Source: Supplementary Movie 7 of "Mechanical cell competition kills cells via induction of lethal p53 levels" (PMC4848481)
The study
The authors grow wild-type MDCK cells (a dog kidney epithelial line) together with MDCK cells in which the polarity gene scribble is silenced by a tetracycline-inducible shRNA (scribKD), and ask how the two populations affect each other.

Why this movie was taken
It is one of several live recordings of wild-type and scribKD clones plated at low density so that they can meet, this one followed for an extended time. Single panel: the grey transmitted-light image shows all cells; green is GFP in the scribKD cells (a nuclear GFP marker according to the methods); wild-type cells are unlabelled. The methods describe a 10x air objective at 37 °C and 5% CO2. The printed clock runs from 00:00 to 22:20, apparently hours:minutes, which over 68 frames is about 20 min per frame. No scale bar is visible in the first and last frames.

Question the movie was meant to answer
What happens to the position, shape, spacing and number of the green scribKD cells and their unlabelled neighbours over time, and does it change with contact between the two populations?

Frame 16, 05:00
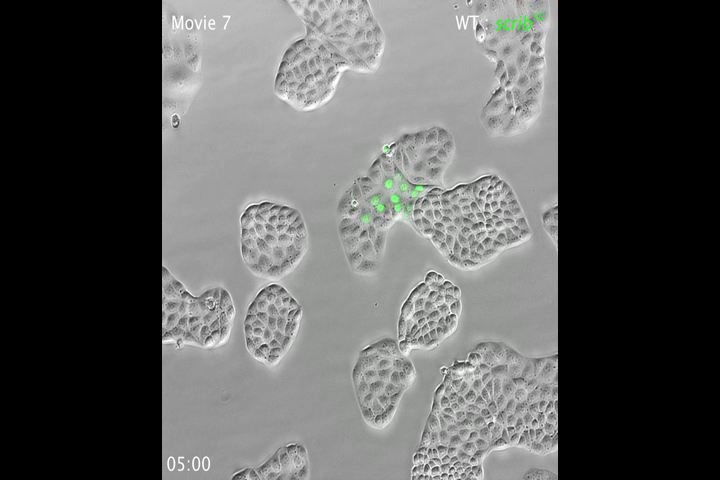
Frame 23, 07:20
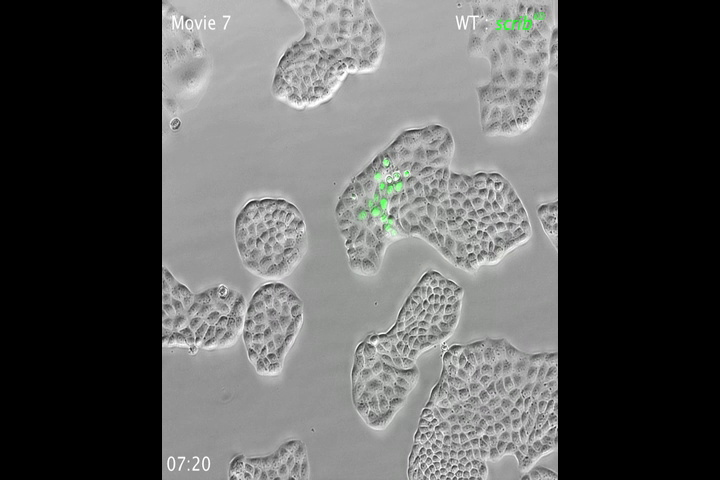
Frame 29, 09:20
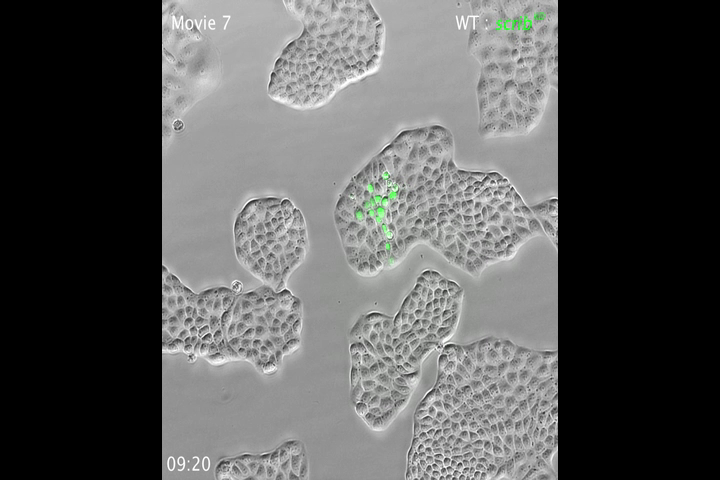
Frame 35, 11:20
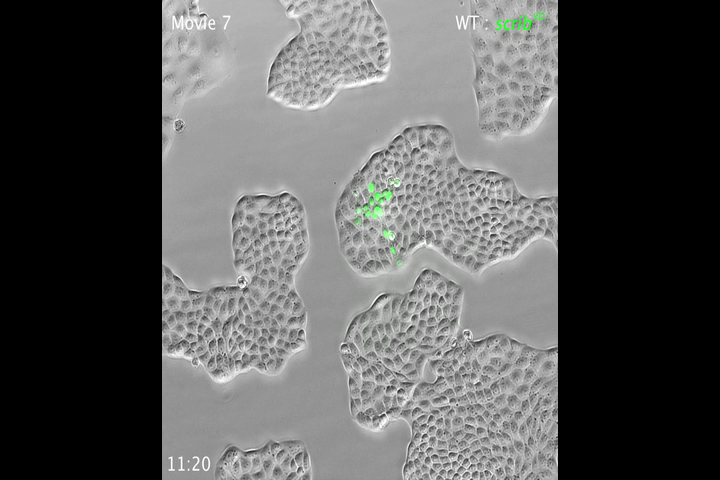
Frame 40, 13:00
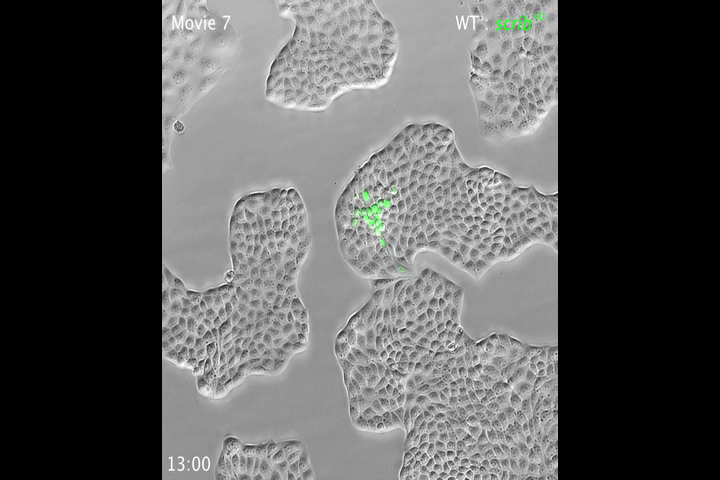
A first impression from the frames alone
A dim-GFP scribKD cell behaves like its unlabelled neighbours and lasts to the end. Seen: one or two nuclei at the front are much fainter than the rest by about 03:00. A faint nucleus in the matching place later forms the outer tail, moves outward with the unlabelled margin, does not return with the rest of the tail near 13:00, and is still present at 22:20. By contrast, a bright scribKD cell isolated at the small-island seam rounds up by 05:00. Isolation alone therefore does not predict survival. Inference: low GFP may mark weak knockdown, a flatter cell, or a cell that keeps adhesion with its neighbours. Continuity through the crowded 05:00–07:20 period is likely but not proved.

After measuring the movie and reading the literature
A dim loser cell survives; dimness doesn't explain it
One faintly green scribble-silenced kidney cell leaves its doomed clone and is still flat 22 hours later, but its equally faint partner rounds up and a bright cell beside it also lasts to the end, so in these few cells faint green does not predict survival.

When wild-type sheets meet a scribble-silenced clone, the clone is squeezed and eliminated. The first reader noticed one faintly green scribKD cell that seemed to escape, and suggested that faint GFP might mark weaker knockdown or better adhesion.

Two limits come first. Scribble, E-cadherin and p53 were not stained in this clone, so no cause can be shown. And my own test of the obvious alternative, local crowding, came out against a simple version of it.

The cell is real. Two faint nuclei lie side by side at the front facing the large wild-type island and trace back to the first frame. Before contact they match, at 1450-1700 units against about 5000 for the brightest cell. They touch at frames 14-15, so identity there is uncertain. From frame 16 one of them, D1, is followed without a gap to 22:20 at steady brightness, first at the free margin and then within the later seam, still flat. The stretch the reader flagged is resolved.

The suggested meaning fails. Of three dim cells followed, one survives. The equally faint partner rounds up at 08:20-08:40, and a third most likely rounds at the collision seam. Of two brighter cells, one rounds at the seam and one, apparently a daughter of a division at about 07:20, lasts beside D1 to the last frame. Movie 1 gives one reverse pair: a faint tail cell breaks up while the bright one next to it lasts to 52 h. The marker was put in on a separate vector from the silencing construct, and the paper's resistant cells keep the silencing.

Why D1 lasts is open. Both survivors had left the clone, and two of the three cells that rounded were packed among other green cells. But the seam cell rounded alone, and both survivors ended at a higher blob count (28-30) than the cells that rounded (15-22). In Movie 8's control half a lone bright cell lasts a long time and is then gone, so D1 may only be late.

Moving like its neighbours is weakly supported: the bright tail cell also does so, and control patches vary widely.

The paper already reports that contact without enclosure does not kill, shows lone nuclei at 54 h, and ties p53 to density. Later modelling expects some survivors. What is left as new is five fates in one clone. The reader's point that isolation alone does not predict survival stands.

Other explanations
(1) Low GFP marks weak knockdown (about 7%). Against: GFP-NLS was introduced on a vector separate from the tet-inducible shRNA (Methods); equally dim D2 rounds; the bright tail cell survives; and the paper's resistant cells keep the knockdown, so resistance need not mean weak silencing. Not directly excluded: no Scribble staining of this clone. 
(2) D1 and perhaps the tail cell are individually resistant, like scribRES, or have lower E-cadherin (about 15%). For: they tolerate a higher blob count than the cells that rounded; Supplementary Fig. 2h shows some scribKD cells with E-cadherin near wild-type level. Untested here. 
(3) D1 has simply not been eliminated yet. This can overlap with any of the above and is likely: in Movie 8 control a lone bright cell lasts many frames and is then gone; control elimination times in Fig. 2o centre near 17 h, while D1 is enclosed for about 8 h. 
(4) Dimness is shape or focus. Partly true: D2's peak rose from 47 to about 90 and its signal about 1.4-fold as it compacted. But D1 and D2 were dim in integrated signal from the start, so a real lower content is likely. 
(5) Identity switch or compression artefact: rejected for D1 in frames 16-68.

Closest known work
PMC4848481 (source, opened): fully surrounded, compacted clones are eliminated, merely contacted ones are not; resistant scribKD cells can be isolated. Same: some scribKD cells outlast contact. Differs: clones and selected lines, not single cells in one clone; no test of GFP level. PMC8137148 (opened, passages): MDCK Scrib loser death modelled as a probability rising with local density, with a fraction surviving at 80 h. Same: lone survivors expected by chance. Differs: no marker intensity. PMC13382627 and PMC4914932: abstracts only, other MDCK loser systems. Bove et al. 2017 not available. Left as new: only the five tracked fates in this clone, including a pair of equally dim neighbours with opposite fates.

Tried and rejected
Crowding as the whole cause: density proxy came out against it (see best explanation). Local-flow test of 'behaves like its unlabelled neighbours': D1 correlates with surrounding phase motion (r = 0.48 in x, 0.81 in y, frames 22-68), but near zero in frames 38-44 (-0.23, 0.00), and in frames 22-30 it moves 31 px outward against 14.5 px for its surroundings. The bright tail cell gives 0.43 and 0.39, and unlabelled control patches scatter from 0.12 to 0.82, so the test cannot single D1 out. Alternative assignment in frames 22-26 (D2 becomes the bright tail survivor) rejected because B halves, D2's intensity stays steady and the dark phase spot stays beside D2. Single dim cells were not tracked in Movie 2 (frames 4 h apart). Intensities come from a compressed composite and are relative only.

